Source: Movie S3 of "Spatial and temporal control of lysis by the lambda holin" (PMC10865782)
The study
The authors use time-lapse phase-contrast and fluorescence microscopy of single E. coli cells to ask what sets the shape and site of lysis. Lambda makes three kinds of lysis protein: a holin (inner membrane), an endolysin (cell wall) and spanins (outer membrane).

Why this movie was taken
The cells are E. coli MG1655 carrying a lambda prophage with amber mutations in both spanin genes (Rz and Rz1); holin and endolysin are intact. The prophage was induced by heat. EDTA, which weakens the outer membrane by removing divalent cations, was added at 42 min after induction; after 5 min of shaking, cells were imaged at once at 37 °C. Phase contrast only, no fluorescent marker; cells look dark on grey. The file joins separate clips of different cells: the first frame has a 5 µm bar, the last a 2 µm bar. Red numbers are a counter, printed without a unit (probably seconds); it may restart between clips. The methods give 0.5-5 frames per second; the exact rate here is not stated.

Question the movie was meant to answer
Without spanins but with a weakened outer membrane, does the cell's shape or darkness change, how, and where along the cell?

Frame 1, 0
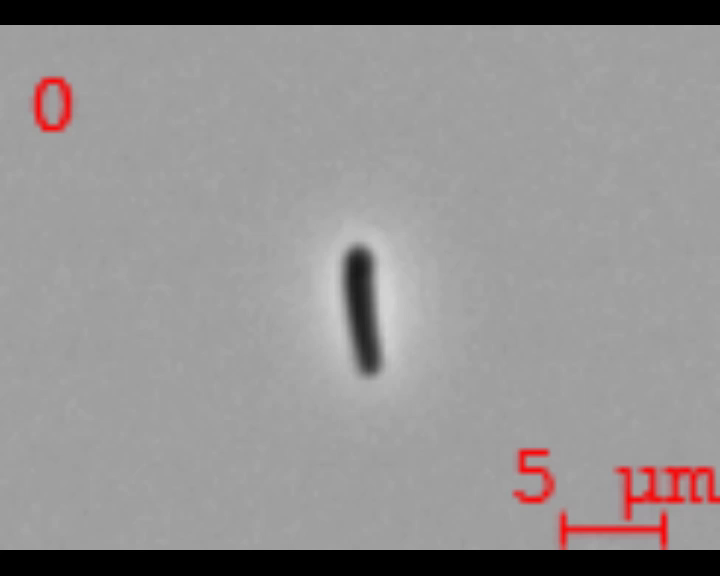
The system is an E. coli cell whose three-layered envelope is about to be attacked by the phage growing inside it. Heat inactivates the lambda repressor, and the prophage then makes virions and lysis proteins. From other work, holin collects harmlessly in the inner membrane until it triggers abruptly, opening holes large enough to release endolysin, which cuts the peptidoglycan that gives the rod its shape and resists turgor. Spanins, which link inner and outer membranes, then remove the last barrier, probably by fusing the two. This cell has no functional spanins, so its outer membrane should remain after the wall is cut. EDTA pulls out the divalent cations that bridge neighbouring lipopolysaccharides, so the experiment asks whether a weakened outer membrane gives way without spanins, and where.

At this moment the cell still holds its contents and its shape. It is a smooth, slightly curved rod about 6.5 µm long with rounded poles, so the wall is still bearing load, and its evenly high phase density means that the cytoplasm has not leaked measurably. EDTA has therefore not lysed this cell by itself. Imaging began roughly 47 min after induction, close to the usual holin triggering time, but phase contrast alone cannot show whether holin has already fired.

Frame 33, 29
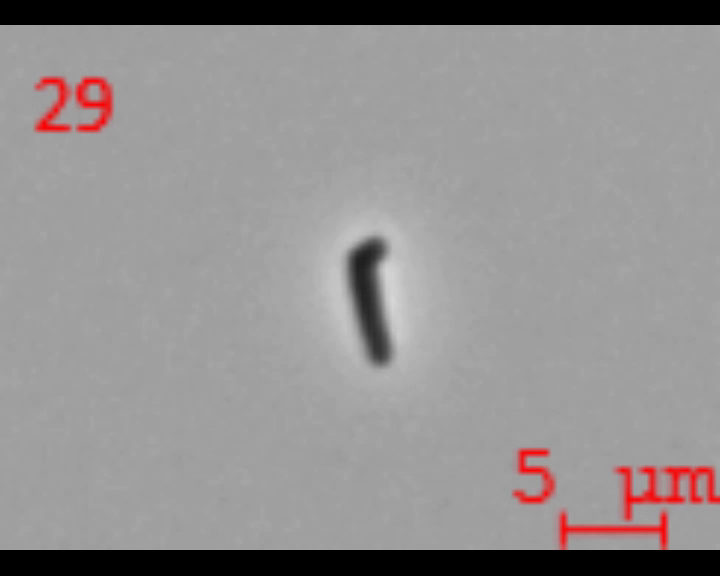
The cell wall has now failed locally near one pole, and the cell's contents are pushing out there. The pole keeps its rounded shape until about clock 10, is blunter by 14 and lopsided by 19. By 24 a knob projects from one side, and by 29 it is a blunt, angled outgrowth about 1 µm wide. The rest of the rod keeps its form, so its wall is not yet failing everywhere at once.

This probably means that holin has already fired and released endolysin, and that cut peptidoglycan gave way first at this pole. Residual internal pressure could then drive the bulge, but a softened polar cap bending sideways would look similar. EDTA weakening alone is less likely to bend the cell so sharply, though no control is shown here.

The outgrowth is nearly as phase-dense as the rod, so it holds cytoplasm, still enclosed by at least the outer membrane. The cell has deformed without bursting, with no marked loss of contents.

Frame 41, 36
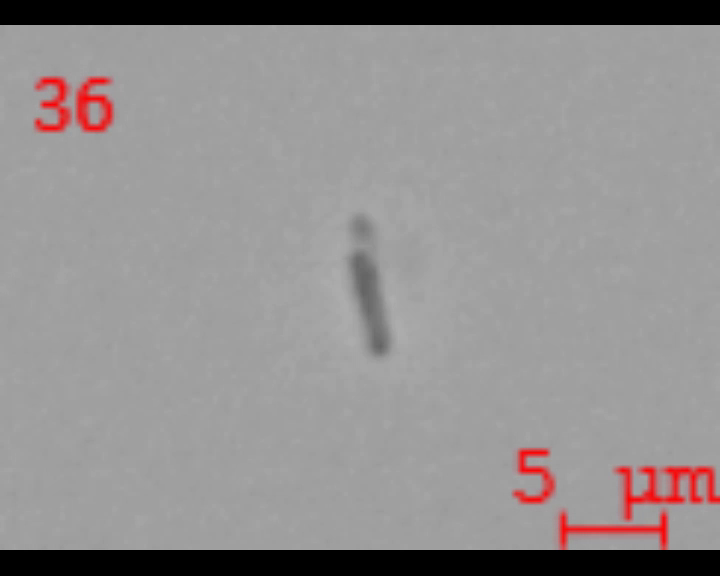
The cell has now lysed: its weakened outer membrane has given way without spanins. The bent cell stays dense to clock 34, with the polar outgrowth only becoming rounder and swinging slightly more in line with the rod. By 35 the cell has lost about half of its total darkness and most of its halo, and by 36 about two thirds, so much of the cytoplasm escaped within one or two counter units. After some 20 units of slow deformation, such sudden loss fits rupture better than gradual leakage, probably driven by residual internal pressure.

The break is probably at the deformed pole, where a faint smudge lies beside the cell and the outgrowth becomes a pale body. By 36 this body sits beyond the rod's end with little visible connection; it could be a torn-off polar cap or a resealed membrane vesicle.

The remaining rod, about 5 µm long, stays straight as a pale ghost, so enough wall or outer membrane survives to hold its shape. Wall damage was therefore probably incomplete or concentrated near the pole.

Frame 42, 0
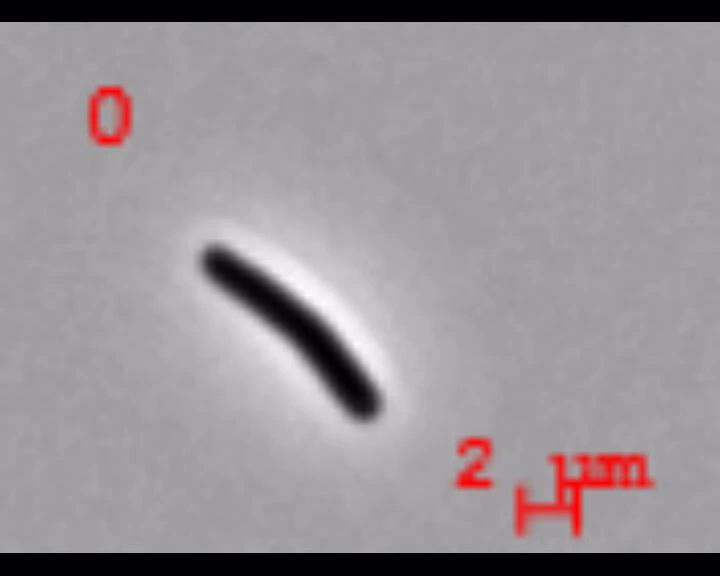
This is a second cell, still before lysis, so the return to a dark rod is a cut between clips and not recovery of the ghost. Its envelope still holds the cytoplasm, shown by the high phase density from pole to pole and the strong halo; the cell is so close to full black that small differences inside it may be hidden. The wall still sets the shape: the cell is about 7.5 µm long and 1 µm wide, with both poles rounded and no bulge or constriction.

The rod curves gently, most noticeably near mid-cell. Such a bend may be inherited from growth or may reflect early, uneven wall weakening; one frame cannot separate these. Holin may or may not have fired, since triggering need not change phase density at once.

Like the first cell, this one has survived EDTA exposure until now, which again suggests that outer membrane weakening alone does not cause immediate lysis. It can now test whether failure starts at a pole again, or whether that site varies between cells.

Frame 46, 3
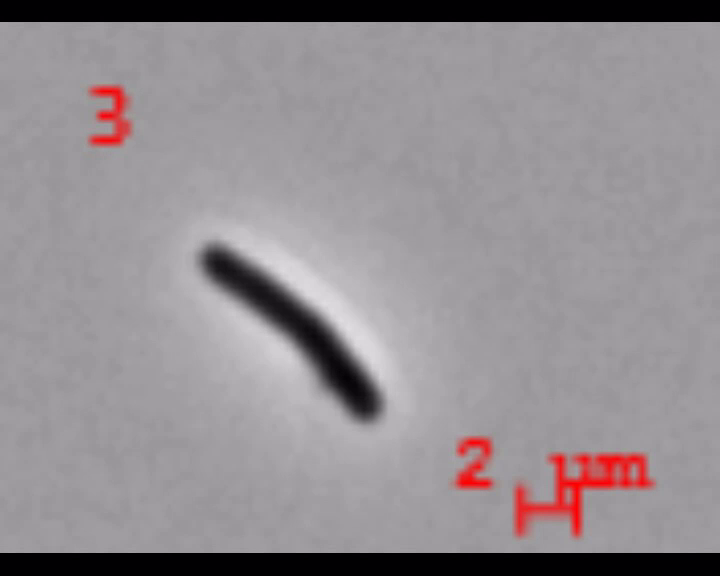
The second cell's wall is now probably yielding in its sidewall, not at a pole, while the whole cell starts to pale. By clock 1 a faint swelling appears on the inner side of the curve, about 2 µm from one pole; by 2 it is a low shoulder, and it persists at 3. Both poles stay rounded and the rod lengthens by no more than about 1%, so most of the wall still bears load. Endolysin cutting probably left a weak patch here, though the cause of its position is unclear.

Over the same three units the halo loses about a quarter of its strength and the cell about a tenth of its phase density, more in the half farther from the bulge, while the region beside the bulge stays darkest. So small a bulge could hardly dilute the cytoplasm this much, so loss of contents, probably through the EDTA-weakened outer membrane, fits better; water entry or contents shifting toward the bulge could contribute. Unlike the first cell, this one starts losing density almost as soon as it deforms, but it has not burst.

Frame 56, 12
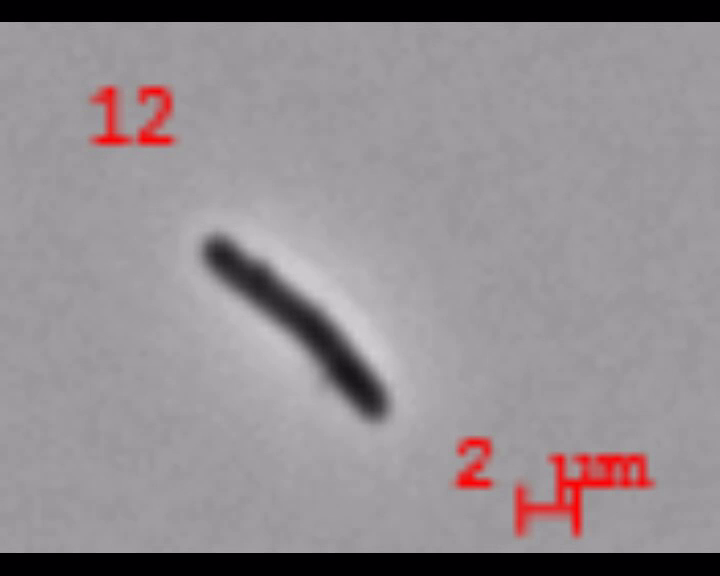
The second cell's wall has now probably yielded at another place and is stretching lengthwise, while the cell keeps paling. A small shoulder appears by clock 8 on the outer side of the curve, about 2 µm from the pole opposite the first swelling, and it is distinct by 10 to 12. The first swelling persists without clear growth, and both poles stay rounded. Two separate weak patches suggest that endolysin is cutting the wall at more than one site, although phase contrast cannot show the cuts themselves.

Over these nine units the rod also lengthens by about 4%, to 7.9 µm, without widening. That is too fast for growth if the units are seconds, so remaining pressure is probably stretching wall that endolysin has loosened.

Phase density and halo fall along the whole rod, quickly at first and then more slowly, with the half beside the first swelling still darkest. The sharp outline argues against focus drift, and a rod only slightly longer cannot account for a further loss of about 14% by dilution alone. This fits continued leakage through small breaches in the weakened outer membrane, which so far has not stopped the deformation.

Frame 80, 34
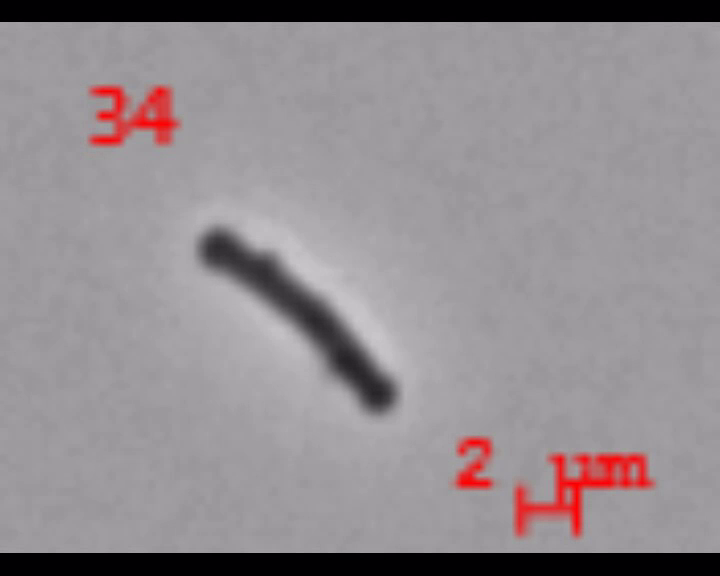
The second cell's wall is now probably yielding at its poles too, while the cell goes on paling more slowly. The pole nearest the outer-side bulge rounds into a small knob from about clock 23, with a slight neck behind it, and is about 1.2 µm wide by 34. The opposite pole is knobbed by 31 to 34, at about 1.1 µm. Both caps end up somewhat wider than the adjoining rod, so endolysin has probably softened the wall widely enough for residual pressure or membrane tension to round them. Slight narrowing of the rod beside stiffer caps, as pressure falls, could contribute.

The outer-side bulge becomes a little sharper and the inner-side one persists, but neither balloons. The rod lengthens a little further, to about 8.1 µm, and then nearly stops, so enough wall or outer membrane remains to hold its shape. Phase density falls by about a tenth over these 22 units, less steeply than at the start and with no sudden step, which supports continued leakage over rupture.

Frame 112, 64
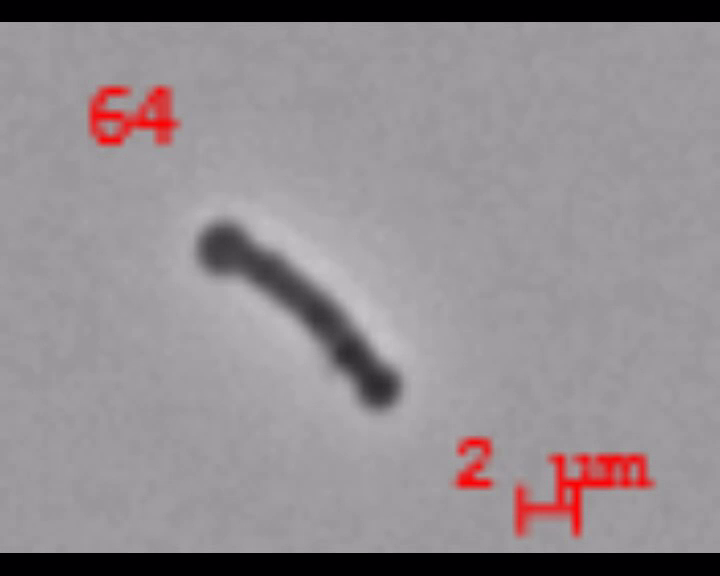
The second cell is rounding up at its poles, most strongly beside the outer-side bulge, where the small knob grows steadily from about 1.2 to 1.6 µm across on a rod about 1 µm wide, roughly doubling its volume. The tip hardly advances, so the sphere expands mainly sideways and back into the rod. Real enlargement weakens my idea of stiff caps beside a narrowing rod; endolysin has probably cut the polar wall enough for membrane and cytoplasm to take a rounder form. The opposite knob grows less, to about 1.25 µm.

As the sphere grows, the outer-side bulge flattens and is nearly gone by 64. Its contents and membrane may have been drawn into the wider pole, where a larger radius takes less pressure to expand, though local deflation is possible.

Phase density keeps falling without a jump, by about 14% in the sphere but only about 5% in the opposite knob, and stays highest around the inner-side bulge and its nearby pole. Slow leakage therefore probably continues through an envelope that has not burst, and water entering the swelling sphere may dilute it further. The curved middle still keeps its rod form.

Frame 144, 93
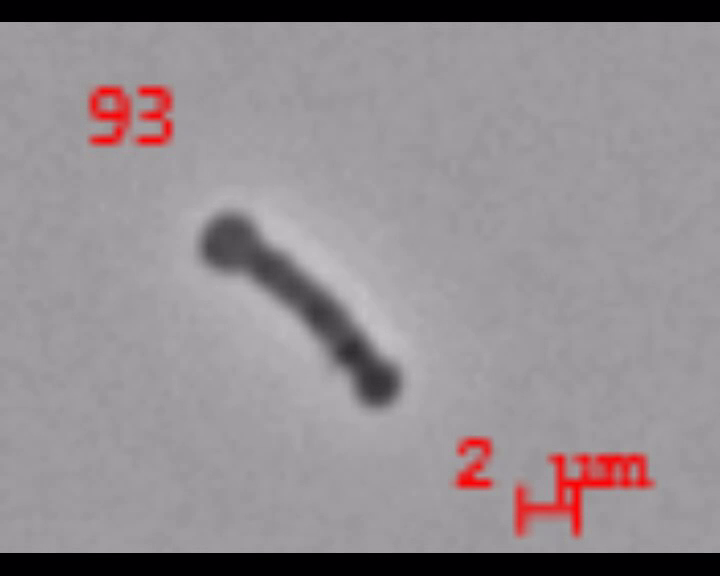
The second cell is still rounding up at both poles: the sphere beside the former outer-side bulge widens from about 1.6 to 1.8 µm, adding about half its volume again, and the opposite knob from about 1.25 to 1.35 µm. The distance from tip to tip hardly changes while the two centres move closer, so the sphere is probably taking over neighbouring sidewall as endolysin frees more membrane from the wall. The junction stays abrupt and the rod keeps its width and most of its curve, suggesting that wall still supports it.

The sphere now looks clearly paler than the far pole although it is probably the thicker part, which suggests more dilute contents. In a companion movie of blocked lysis a larger sphere stays evenly dark, so size alone does not make a sphere pale. Water entry as it swells, or leakage through its stretched, EDTA-weakened outer membrane, could explain this. The far end stays densest, most of all at the inner-side bulge; small proteins should even out quickly, so slowly moving nucleoid, ribosomes or virions, or an unseen internal barrier, may maintain the difference. Density still falls without a jump, so the envelope has not burst.

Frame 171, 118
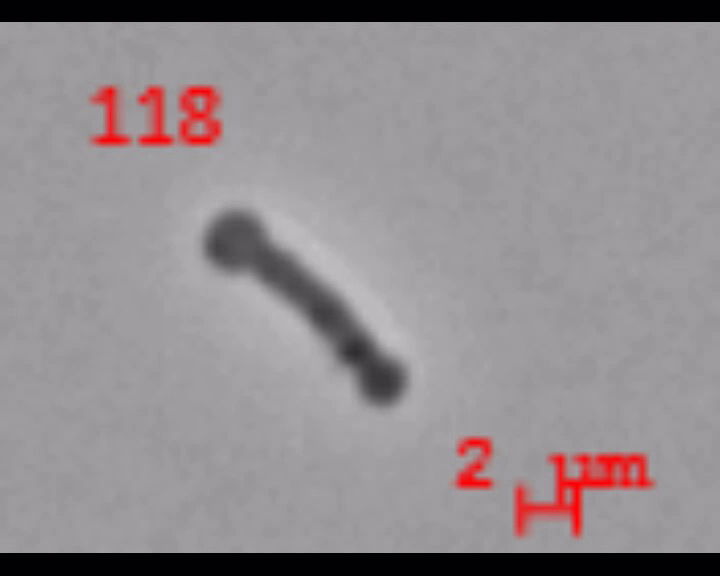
The second cell is still swelling at its poles, but slowly: the sphere widens from about 1.8 to 1.9 µm over these 25 counter units, nearly a fifth more volume, and the opposite knob reaches about 1.4 µm. The distance between the two tips and the width of the rod hardly change, so the remaining wall or outer membrane still holds the curved middle. Some residual pressure or membrane tension evidently still stretches the sphere; growth has probably slowed because leakage has relieved part of the pressure, or because endolysin has little accessible wall left to cut there.

Phase density falls slightly further, mostly in the sphere and rod and without a jump, so the envelope still has not burst. The darkest patch persists in the rod just behind the smaller knob, about 2 µm from that pole, which is where the first sidewall swelling formed. It may therefore be extra thickness at the swelling, seen partly from above, or slowly moving material such as nucleoid or packed virions held there; phase contrast cannot separate these. A faint denser patch also appears on the flank of the sphere, on the inner side of the cell's curve.

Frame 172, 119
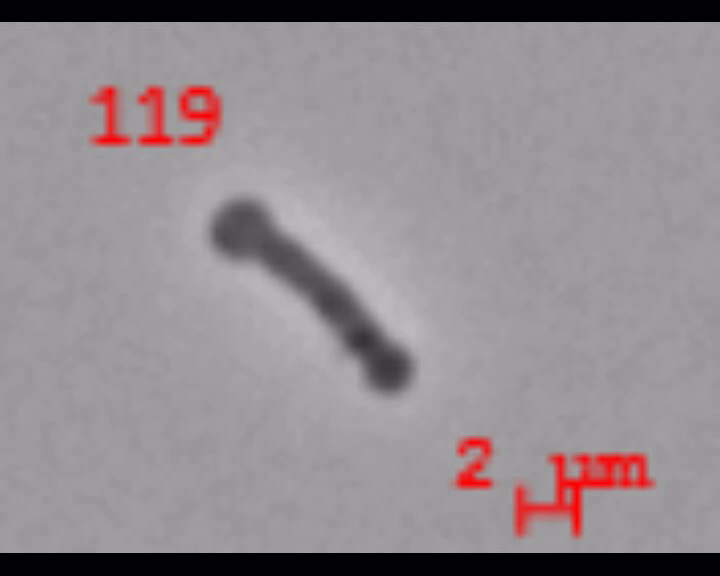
The second cell did not visibly change over this single counter unit. Its polar sphere, the smaller knob opposite and the curved rod between them keep their sizes and arrangement, and the whole cell shifts as one piece, with no sign of a pole tearing off. The rod and knob look about 3% paler, but the sphere does not; because this coincides with the shift, a small change of stage or focus is likelier than a sudden leak. The darkest patch stays just behind the smaller knob, so the envelope is still holding dense material.

So far, the two cells suggest that without spanins a weakened outer membrane can fail in different ways. The first cell deformed at one pole and then lost its contents within one or two units, whereas this one has rounded at both poles and paled over more than 100. Probably the outer membrane ruptured widely in the first and has opened only small leaks here, leaving enough pressure or tension to stretch the poles gradually. Two cells cannot show which outcome is typical, and this movie shows no untreated control.

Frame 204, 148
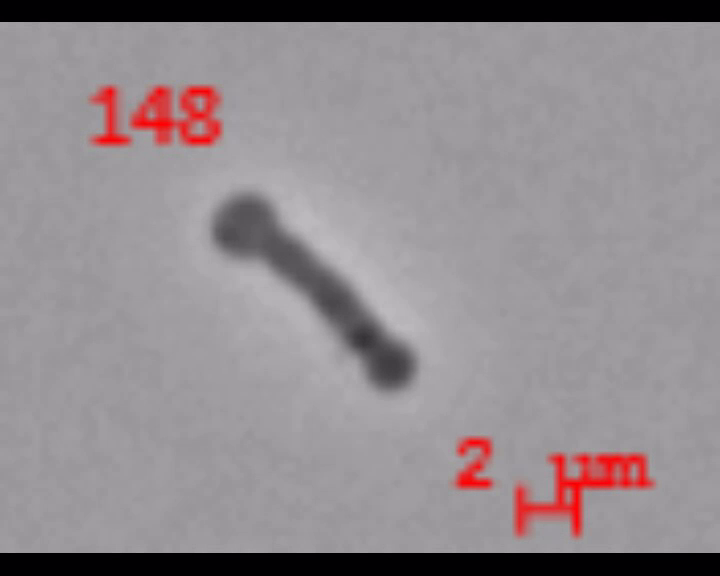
The second cell is still swelling slowly and paling without bursting. Over these 29 counter units its polar sphere widens from about 1.9 to 2.0 µm, nearly a fifth more volume, while the knob opposite grows only slightly, to about 1.45 µm, and the distance between the tips holds. The curved middle stays a narrow rod but straightens a little, so the remaining wall, or the outer membrane itself, still holds its width and is probably less able to hold its bend.

Phase density falls a little further in the sphere and rod, with no sudden step. This fits slow loss through small openings in the weakened outer membrane together with dilution in the growing sphere, whose expansion shows that pressure or tension has not run out. The densest patch, at the site of the first sidewall swelling behind the smaller knob, hardly pales at all. Whatever makes it dense neither spreads along the cell nor escapes: it may be large or packed material, or local thickness of the swelling. Spanin loss with EDTA has so far left this cell deformed and partly emptied, but not ruptured like the first.

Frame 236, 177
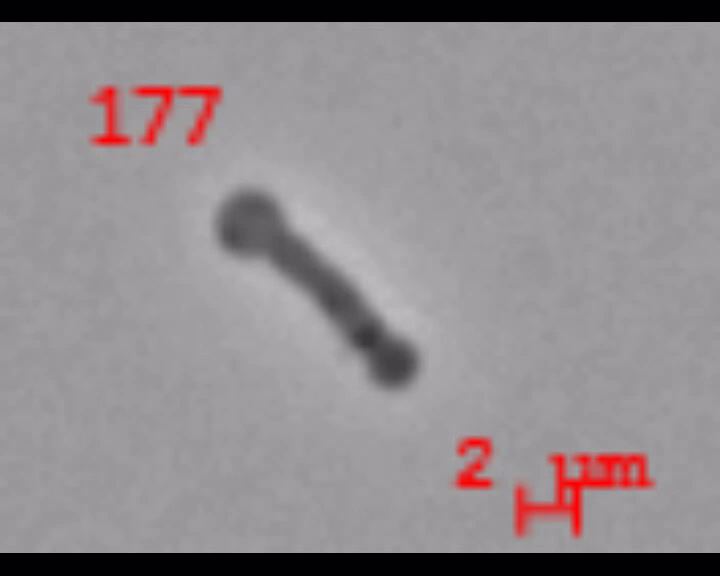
The second cell's envelope is unbroken, but its polar sphere is still being stretched, from about 2.0 to 2.1 µm across, while the smaller knob gains only slightly and the rod's width, bend and tip-to-tip length hold steady. The sphere is now about twice as wide as the rod and poorly supported by wall, so its outer membrane probably carries most of the load there. Remaining wall or the outer membrane still supports the rod.

The sphere pales by about a tenth, more than the knob and without a sudden step, as expected if its contents leak, are diluted, or both. A denser patch on the flank of the sphere, on the inner side of the cell's curve, stays in place and stands out more. Freely diffusing protein should even out across the sphere within seconds, so this patch probably marks slow-moving or membrane-attached material left behind; a fold, a small second bulge or uneven membrane thickness could look similar. The stronger dense spot behind the smaller knob also stays put.

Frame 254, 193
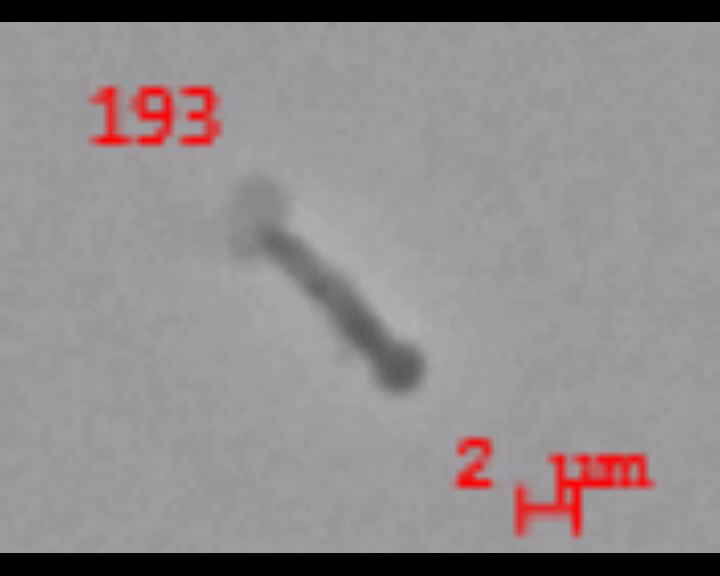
The second cell has now burst at its polar sphere, so its weakened outer membrane also fails abruptly without spanins. The sphere stays about 2.1 µm wide, dense and round through clock 188. One unit later, at 189, it is a pale ghost of two unequal lobes. The smaller lobe lies at the sphere's former denser flank patch, which may mark the rupture site, but it could also be resealed membrane or escaping material. Pressure or membrane tension probably ruptured this wide, poorly supported cap once it had been stretched enough, perhaps at a small EDTA-weakened defect.

The rest of the cell empties after the sphere, not with it. At 189 the rod has paled mainly near the sphere, and the dense spot behind the knob is still nearly as dark as before. By 190 to 191 the rod, spot and knob have lost about a fifth to a third of their density, and then the loss slows. This order shows contents draining out through the broken sphere, so rod and knob were connected to it rather than sealed off. The spot fades too, so any material there was not firmly fixed. The rod and knob still stay much denser than the sphere at 193, with density rising toward the knob, so some packed or slow-moving material remains. Surviving wall probably keeps the rod narrow, but it straightens further as the load on it is released.

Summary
Lambda breaches E. coli's envelope in layers. From other work, holin opens the inner membrane, endolysin cuts the wall, and spanins remove the outer membrane; losing either spanin blocks lysis and leaves spherical cells held by an intact outer membrane (PMC5295617). Here spanins are absent and EDTA weakens the outer membrane. Both cells began as dense, intact rods, so EDTA alone had not burst them.

The first cell's pole became lopsided by clock 19 and grew a knob by 24-29, probably where endolysin had weakened the wall. Between 34 and 35 the cell abruptly lost about half its darkness, leaving a pale rod ghost and a separate-looking pale body by 36.

The second cell, with its counter restarted, formed slight sidewall swellings by 2 and 8-12 and lengthened from about 7.5 to 8.1 µm by 34, while paling quickly at first and then slowly. Its poles became knobs from 23-34. One grew into a sphere about 1.6 µm wide by 64 and 1.8 µm by 93, and kept swelling slowly to 2.1 µm by 177. This sphere burst between 188 and 189; the rod and opposite knob then drained through it by 190-191 but kept some dense material to 193.

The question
The movie answers most of it. Both cells changed shape before losing density abruptly, and in both the main deformation was polar. The first cell's knob (24-29) preceded collapse at 34-35. The second cell paled gradually from the start, rounded at both poles, then burst at the larger sphere (188-189). Small sidewall swellings (2-12) did not burst. A weakened outer membrane can therefore fail without spanins, with the rupture at the pole clear in the second cell and probable in the first. This resembles the polar lysis in a companion movie, where contents spill from one pole and leave a rod ghost. In contrast, the cell with blocked lysis in that movie, and a spanin-mutant cell in another, round up whole into dense spheres that do not burst while shown. EDTA thus probably turns a blocked cell into one that can lyse at a pole. Two cells cannot show how common this is, although the caption of a companion movie calls whole-cell rounding after EDTA the less frequent form. EDTA-treated uninduced cells are not shown here, and the counter's unit is uncertain.

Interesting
1. The second cell paled for nearly 190 units before bursting. Cells rounding up in the companion blocked-lysis movie and in an EDTA movie stayed fully dark until the end of the clip or until they burst, so this paling is not a necessary result of wall loss or of EDTA. The envelope may have leaked small molecules or taken up water. I am confident of the paling, but not its cause. Cytoplasmic GFP, a small dye and quantitative phase imaging could separate loss from dilution.

2. The sphere swelled steadily, gaining about 60% in volume between 93 and 177, and then burst. Slow leakage had evidently not removed all pressure or tension. The outer membrane may fail once stretched past a limit that EDTA lowers; this is a guess. Comparing sphere size at bursting across EDTA doses and osmolarities, with many cells, would test it.

3. The cell emptied in order: the sphere by 189, then rod and knob by 190-191, with some density left. Contents flowed out through the broken pole, so no sealed barrier cut off the rod. Packed virions or nucleoid may explain what stayed behind. The order is clear; the nature of the retained material is not. Labelled DNA and capsids, imaged faster, would show what leaves and when.

